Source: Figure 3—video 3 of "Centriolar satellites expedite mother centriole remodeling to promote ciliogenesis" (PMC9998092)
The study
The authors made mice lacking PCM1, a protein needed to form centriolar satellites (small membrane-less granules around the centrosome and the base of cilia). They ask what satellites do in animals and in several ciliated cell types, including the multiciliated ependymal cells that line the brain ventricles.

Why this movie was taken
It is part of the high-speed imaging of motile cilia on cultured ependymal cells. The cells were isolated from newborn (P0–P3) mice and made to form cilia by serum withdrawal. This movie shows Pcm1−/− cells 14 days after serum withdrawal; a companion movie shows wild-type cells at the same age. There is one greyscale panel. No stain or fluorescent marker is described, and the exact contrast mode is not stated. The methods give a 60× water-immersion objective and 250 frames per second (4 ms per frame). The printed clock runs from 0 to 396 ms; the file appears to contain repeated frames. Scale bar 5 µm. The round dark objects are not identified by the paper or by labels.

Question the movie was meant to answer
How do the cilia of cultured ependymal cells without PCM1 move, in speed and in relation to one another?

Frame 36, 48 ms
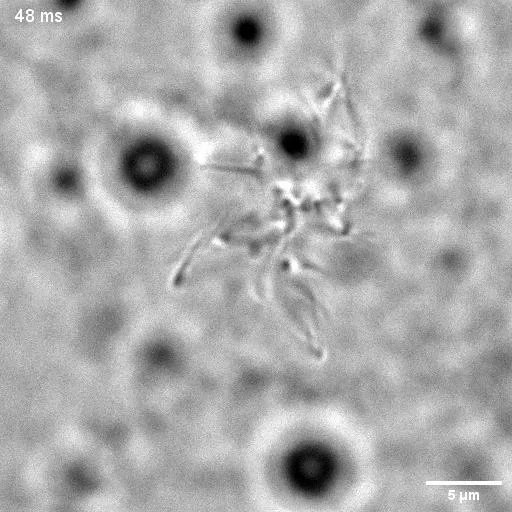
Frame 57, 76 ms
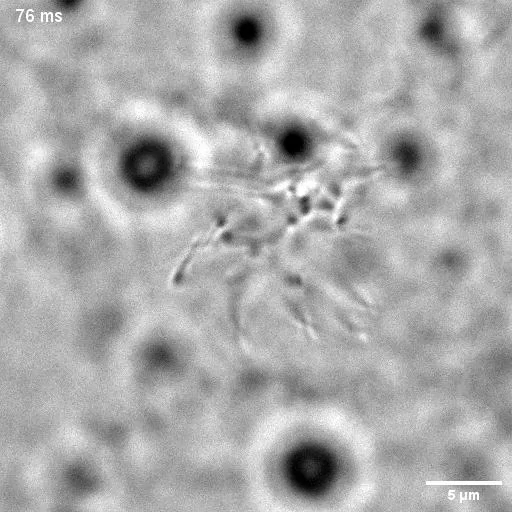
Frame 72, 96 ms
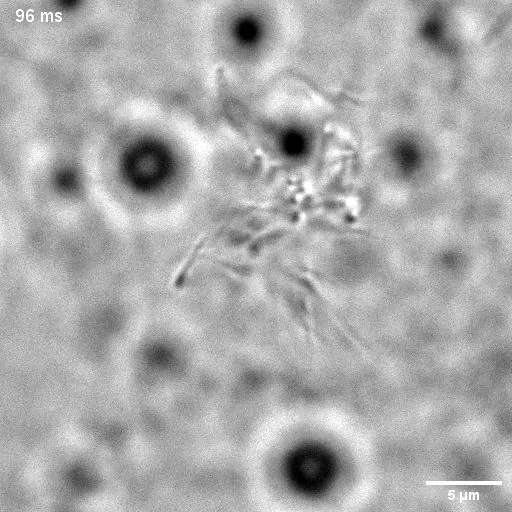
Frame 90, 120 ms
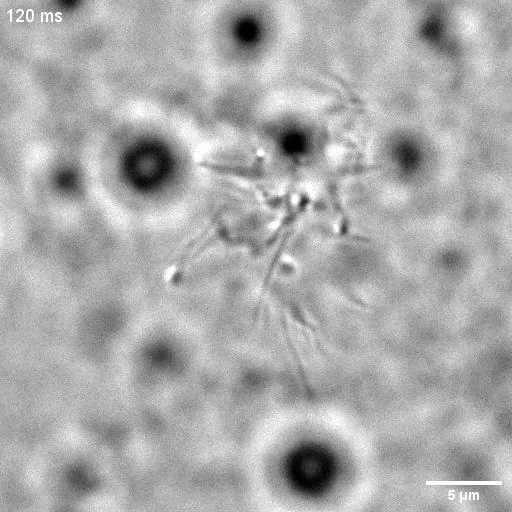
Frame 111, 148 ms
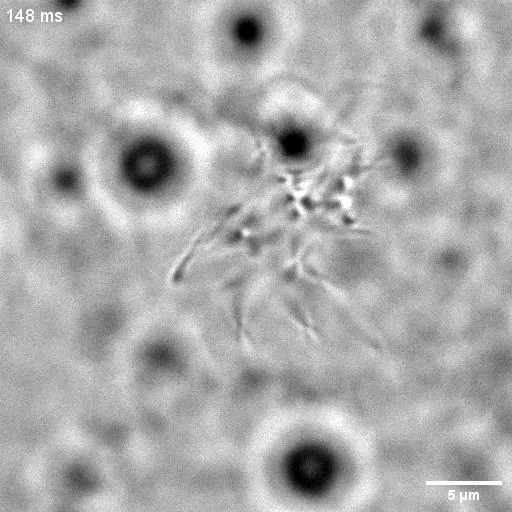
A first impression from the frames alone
Three separate cilia share a slower beat (about 68–69 ms) and keep a similar order while slipping against the faster sideways group (about 59 ms). Matched by place and heading, the crossing shaft recurs near 32, 88, 158, 236, 304 and 372 ms. The lone shaft recurs near 44, 112, 184, 250, 318 and 390 ms, and the longest lower shaft near 56, 124, 192, 264, 336 and 396 ms. Each averages about 68–69 ms. The sideways group is fullest near 12, 68, 124, 186, 246, 304 and 366 ms, or about 59 ms. The lone shaft leads the group by about 24 ms at first, coincides with it near 184 ms and trails it by about 24 ms at the end. The three slow shafts nevertheless stay in the order crossing, lone, long, with gaps of roughly 6–26 ms. This goes further than the notes: a slow subset may be loosely locked to itself while unlocked from close neighbours, so one cell could hold two coexisting rhythms. Inference: intrinsic dynein or axoneme differences, or different length or load, exceed the local flow coupling. Weak points are the 4 ms sampling, identity by place only, one short first interval (32 to 88 ms), and an extra long-shaft extension noted at 240–244 ms that does not fit the series.

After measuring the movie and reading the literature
One mutant cell's cilia beat at unequal speeds
In one brain-lining cell lacking PCM1, filmed for 0.4 seconds, nine measured cilia or small groups beat at unequal average rates from about 14 to 17 times a second, so some slide in and out of step, but the film does not show that the three slowest form a separate locked rhythm.

The decisive tests of a locked slow trio either cannot be run on 0.4 s of one cell or came out against it. Ependymal cells carry tufts of cilia that should beat together. The first reader proposed two rhythms in one PCM1-lacking cell: three cilia at 68-69 ms, loosely locked, against a group at 59 ms.

The timing is largely right. The file holds about 100 real images, 4 ms apart. The group averages 59.0 ms per beat; crossing, lone and long shafts 69.8, 71.2 and 69.6 ms. All three stay slower than the group whenever windows and filters are varied. The lone shaft leads the group by 24 ms, meets it near 180 ms and ends about 32 ms behind; mid-film it merges with the group's edge, so identity there is inferred. The long extension listed at 396 ms is absent.

The locked second rhythm is not supported. Five other traces average 60, 61, 63, 64 and 66 ms, and the slow shafts cannot be told from the 66 ms one (p = 0.40-0.52). None keeps a constant period. Only 1 of 3 slow pairs has a steady lag (crossing-long, SD 5.7 ms), and its linked intervals give p = 0.083. Simulated independent cilia keep the reported order in 31-58% of runs.

Against my reading: the largest gap in the nine means lies just below the trio, one and two clusters fit them equally (BIC 55.9 and 56.6), and no slow-versus-group test survives correction. What does hold is that rates are unequal overall (p = 0.016 and 0.020), and tile spectra prefer one cluster (BIC 204 against 212), though 212 of 317 tiles fit too poorly to count.

The same tile measure gives one rate in the wild-type film (130 of 131 tiles), but that cell, at 43 Hz, exceeds every cell in Figure 3N, and only about 18% of wild-type cells are scored coordinated. The contrast therefore cannot be assigned to genotype. The day-16 mutant film is broad, perhaps over several cells.

The paper reports slow, uncoordinated beating per cell; I found no per-cilium rates in the text, Figure 3 or its three supplements. It shows abnormal axonemes and fewer cilia, either of which could spread rates; that is untested. Frequency mismatch limiting synchrony is known in zebrafish epithelia and flagellar slip in Chlamydomonas. What is left is modest: per-shaft periods and slip in one cell, a known kind of behaviour that puts numbers on 'uncoordinated'.

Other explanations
1. A discrete slow trio locked to itself, as claimed: about 10%. For: three means near 70 ms, the gap below them, kept order. Against: 2 of 3 pairs wander (lag SD 9.6 and 12.6 ms); lone is steadier against a 64 ms trace (6.3); order is expected by chance in 31-58%.

2. A coupled crossing-long pair only (can coexist with the main reading): about 20%. For: both lengthen together, lags of long to crossing -28, -22, -30, -39, -26, -29 ms, interval r = 0.89. Against: permutation p = 0.083 on four intervals; independent cilia are this steady in 7-30% of runs. Touching is possible, as the shafts overlap in projection at 260-276 ms.

3. One common period with timing noise: about 10%. For: no slow-versus-group comparison survives correction. Against: p = 0.016 and 0.020 overall; the lone-group lag moves steadily by 56 ms.

4. Mistaken identity: about 12%. The lone shaft merges with the group edge near 124-132, 184-192 and 244-252 ms, and a second long shaft appears near 280 and 356 ms. Against: outgrowth from the same compact spot at 28-44, 100-120, 304-316 and 380-396 ms.

5. Repeated frames, aliasing or drift: under 3%.

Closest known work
Nearest: PMC9998092 (opened), same movie: slow and uncoordinated. Left as new: only per-shaft periods and slip in this one cell.

PMC9940908, zebrafish nose and brain (opened, passages): unequal beat frequencies in patches limit synchrony to local domains. Differs: across tissue; cilia on one cell beat at similar frequency there, while these nine traces differ by up to about 20% in period.

PMC3973360, Chlamydomonas (opened, passages): two unequal flagella of one cell lock and slip with noise. Same physics, different organism.

PMC4204823, Spag6 mutant (opened, passages): slower, unsynchronised tracheal cilia with disordered basal feet; no per-cilium periods in passages read.

PMC9680496, review (opened; search words matched only the reference list, which cites Pellicciotta et al. 2020 on entrainment of brain cilia; that paper was not found or read, so prior per-cilium work in ependyma is not excluded).

Abstract only: PMC4113993 (Volvox flagella of different intrinsic frequency), PMC7790191 (ependymal alignment).

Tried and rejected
Whole-cell spectrum: one peak at 16 Hz plus harmonic, but it could not resolve a 2.3 Hz split. Single-harmonic pixel peaks: many pixels report twice the beat. Outlying-pair flash as a clock: unreliable (R2 0.27). Automatic lone-shaft trace: contaminated by the group edge and misses the last event, checked by eye. Order-keeping as evidence of locking: rejected by simulation. Mixture test on nine shaft means: undecided. Wild-type contrast as evidence for genotype: set aside because that cell is unusually fast and coordinated. Tracheal, sperm and satellite movies not opened: they do not show ependymal cilia. Not possible here: longer recording, per-cilium tracking in many cells, cause.

